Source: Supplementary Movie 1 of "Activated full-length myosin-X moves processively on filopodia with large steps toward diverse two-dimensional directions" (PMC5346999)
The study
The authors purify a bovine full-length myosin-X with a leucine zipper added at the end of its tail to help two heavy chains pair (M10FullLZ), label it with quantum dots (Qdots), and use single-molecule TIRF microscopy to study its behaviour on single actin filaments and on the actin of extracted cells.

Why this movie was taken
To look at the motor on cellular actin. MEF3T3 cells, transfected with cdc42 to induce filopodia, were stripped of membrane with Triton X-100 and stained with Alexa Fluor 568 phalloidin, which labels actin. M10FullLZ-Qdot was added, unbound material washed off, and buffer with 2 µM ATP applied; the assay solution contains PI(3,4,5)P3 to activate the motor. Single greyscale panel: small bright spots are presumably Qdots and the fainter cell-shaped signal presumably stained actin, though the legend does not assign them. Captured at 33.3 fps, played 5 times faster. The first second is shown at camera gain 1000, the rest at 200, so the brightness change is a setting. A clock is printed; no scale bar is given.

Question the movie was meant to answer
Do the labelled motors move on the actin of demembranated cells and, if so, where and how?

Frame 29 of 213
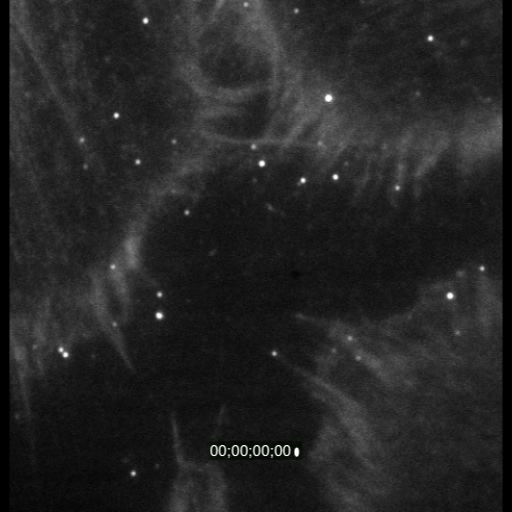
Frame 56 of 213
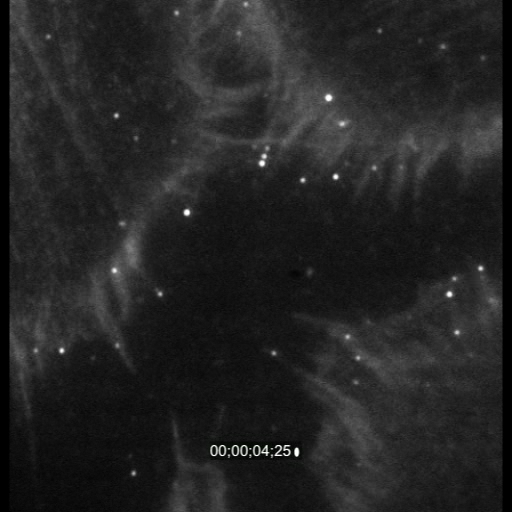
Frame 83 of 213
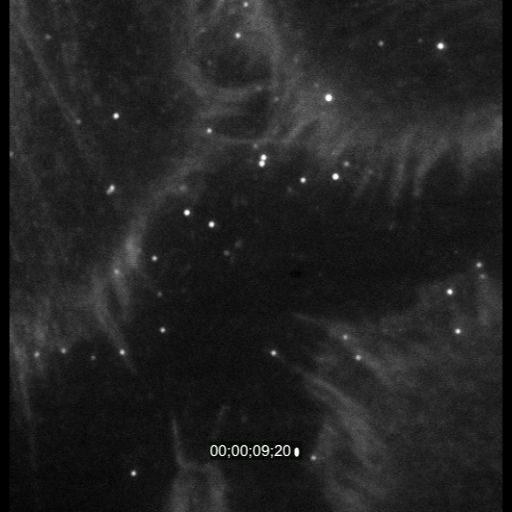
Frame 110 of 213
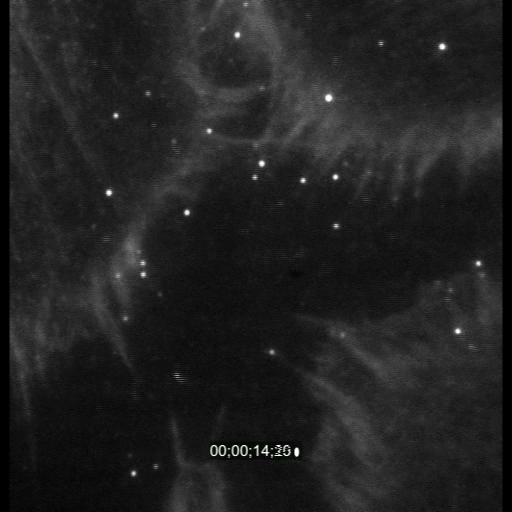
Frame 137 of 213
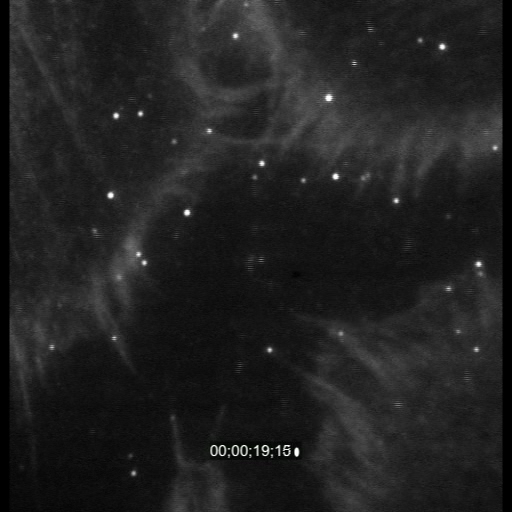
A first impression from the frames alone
A second motor follows the first along the same path and they become one spot at the actin edge. The leader moves outward, stops at the visible actin edge by about frame 97, and stays there. A later follower takes nearly the same line, closes the gap and merges with it by about frame 200. This suggests a reused track with a common stopping place: a filament end, a crosslink or a stuck leader blocking the lane. It would be a minimal version of myosin-X piling up at barbed ends without membrane or tip cargo. One pair is weak evidence, and the late single spot could be one motor left alone.

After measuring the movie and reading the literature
Two motors share a spike but don't merge
On membrane-free cell actin two labelled myosin-X spots climb the same small actin spike on slightly offset lines; the first halts and slips back, and the second dims while still separate, so the apparent merger is blur and dimming.

What could not be tested comes first. The movie has no marker of filament ends, no two-colour labelling, no single-Qdot calibration, no scale bar and no companion movie. The cause of the leader's stop is therefore untested, and two measurements count against reading it as the end of the track. After correcting the opening actin view for its displacement, the edge of visible actin lies 3-5 px beyond the leader by one measure and 8 px by another. Of three moving spots on actin within 8 px of an edge, only this one halted.

What is seen is that two bright spots climb the same small actin spike, one behind the other. The motion is not drift. But they do not become one spot within the clip. At frame 200, where the eye sees one, a dimmer component is fitted 5.3 px behind; a weaker fit gives about 4 px at the end. The total light falls through the supposed merger, from 432 to 312 to 263 amplitude units, because the follower dims; why it dims is unknown. Isolated control spots usually do not need such a second component, although their ranges overlap in single frames. At equal height the follower runs 2.2-2.6 px to the side of the leader's earlier path, as expected on a bundle where the authors already report sideways steps. Two of the first reader's refutation criteria are met.

A second pair on another filopodium gives a useful comparison. Those two spots advance together from frame 92 to 212, 7.9 to 4.5 px apart, and also stay separate. So 0 of 2 pairs merge, and a follower trailing a leader needs no roadblock.

The leader does not simply stay. It drops back 1.5 px at frame 105 and 2.5 px at frames 125-128, then re-climbs. During the second drop the follower stays put, so the spike did not swing as a whole. I first thought such slips were confined to this spot; they are not. Of 23 moving tracks, 2 bright ones jump back, and the other is on actin inside the cell. Both jumps come with a change in brightness, so a cluster of several Qdots whose centre shifts is a serious rival, though the leader is not elongated.

The source figures and text on filopodia show steps and sideways steps, not pairs, halts or mergers. The nearest opened paper, PMC5077179, already describes stalls, back-and-forth motion and tip trapping in live filopodia. What remains new is one halting, slipping spot without membrane, cause unknown. I score it low.

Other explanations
(a) First reader's account, one track, common stop, merge into one spot: about 7%. For: same spike, gap shrinks. Against: offset of 2.2-2.6 px, gap never closed, light falls, 0 of 2 pairs merge.
(b) Queueing on one bundle without merging (leader obstructs follower): about 15%. For: follower stays 4-5 px behind. Against: the gap is several hundred nm at the inferred scale, far beyond a motor's size; the second pair keeps a similar gap while both advance.
(c) Slips are centroid jumps of a multi-Qdot cluster: about 40% for the slips. For: amplitude falls 285->175 in the leader's second slip and rises 189->300 in track 100's jump; leader amplitude never below 113. Against: leader not elongated in y, three-field progression, re-climb.
(d) Bending or fraying of the spike: about 15% for the slips. For: frayed ends plausible. Against: follower does not move, no local actin shift over 0.2 px.
(e) Stuck leader or crosslink rather than actin end: about 35% for the halt; actin ahead of it favours this.
(f) Drift or splice: <3%.
(c)-(e) concern parts of the main reading and overlap with it.

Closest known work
Nearest: PMC5077179 (opened, passages around search words): single myosin 10 in live filopodia shows tipward runs, stalls and random back-and-forth motion, and is described as trapped at the tip. Same: runs broken by stalls and backward motion. Differs: living cells with membrane. 
PMC5346999 (source, opened): same motor and extracted actin, short back steps and lateral steps; no pair or halt described.
PMC11527427 (opened, passages): hundreds of Myo10 at tips, traffic jams or frayed ends proposed; ensembles in cells, not two motors.
PMC5025751 (opened, passages): myosin X on fascin bundles, frequent back steps of tens of nm; no end behaviour in what I read.
PMC3777900, PMC4377546: abstracts only, not opened.
Left as new: at most one spot on extracted actin that halts and slips, and two tandem pairs that do not merge.

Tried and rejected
Merger by intensity sum (falls instead). Drift and splice. Whole-spike motion: coarse fits hinted the follower moved at 123-125, but de-interlacing places its apparent shift before the slip, as it brightened. My first claim that slips were confined to this spot: withdrawn, track 100 also jumps. My first claim that the halt is near the actin end: weakened, since one measure gives 8 px of actin ahead and 2 of 3 comparable movers do not halt. Tracks 51 and 55: jumps on weak texture, discarded on inspection. Pair 62/108: checked as a possible merger, remains two spots. First tracking script failed and was rerun.

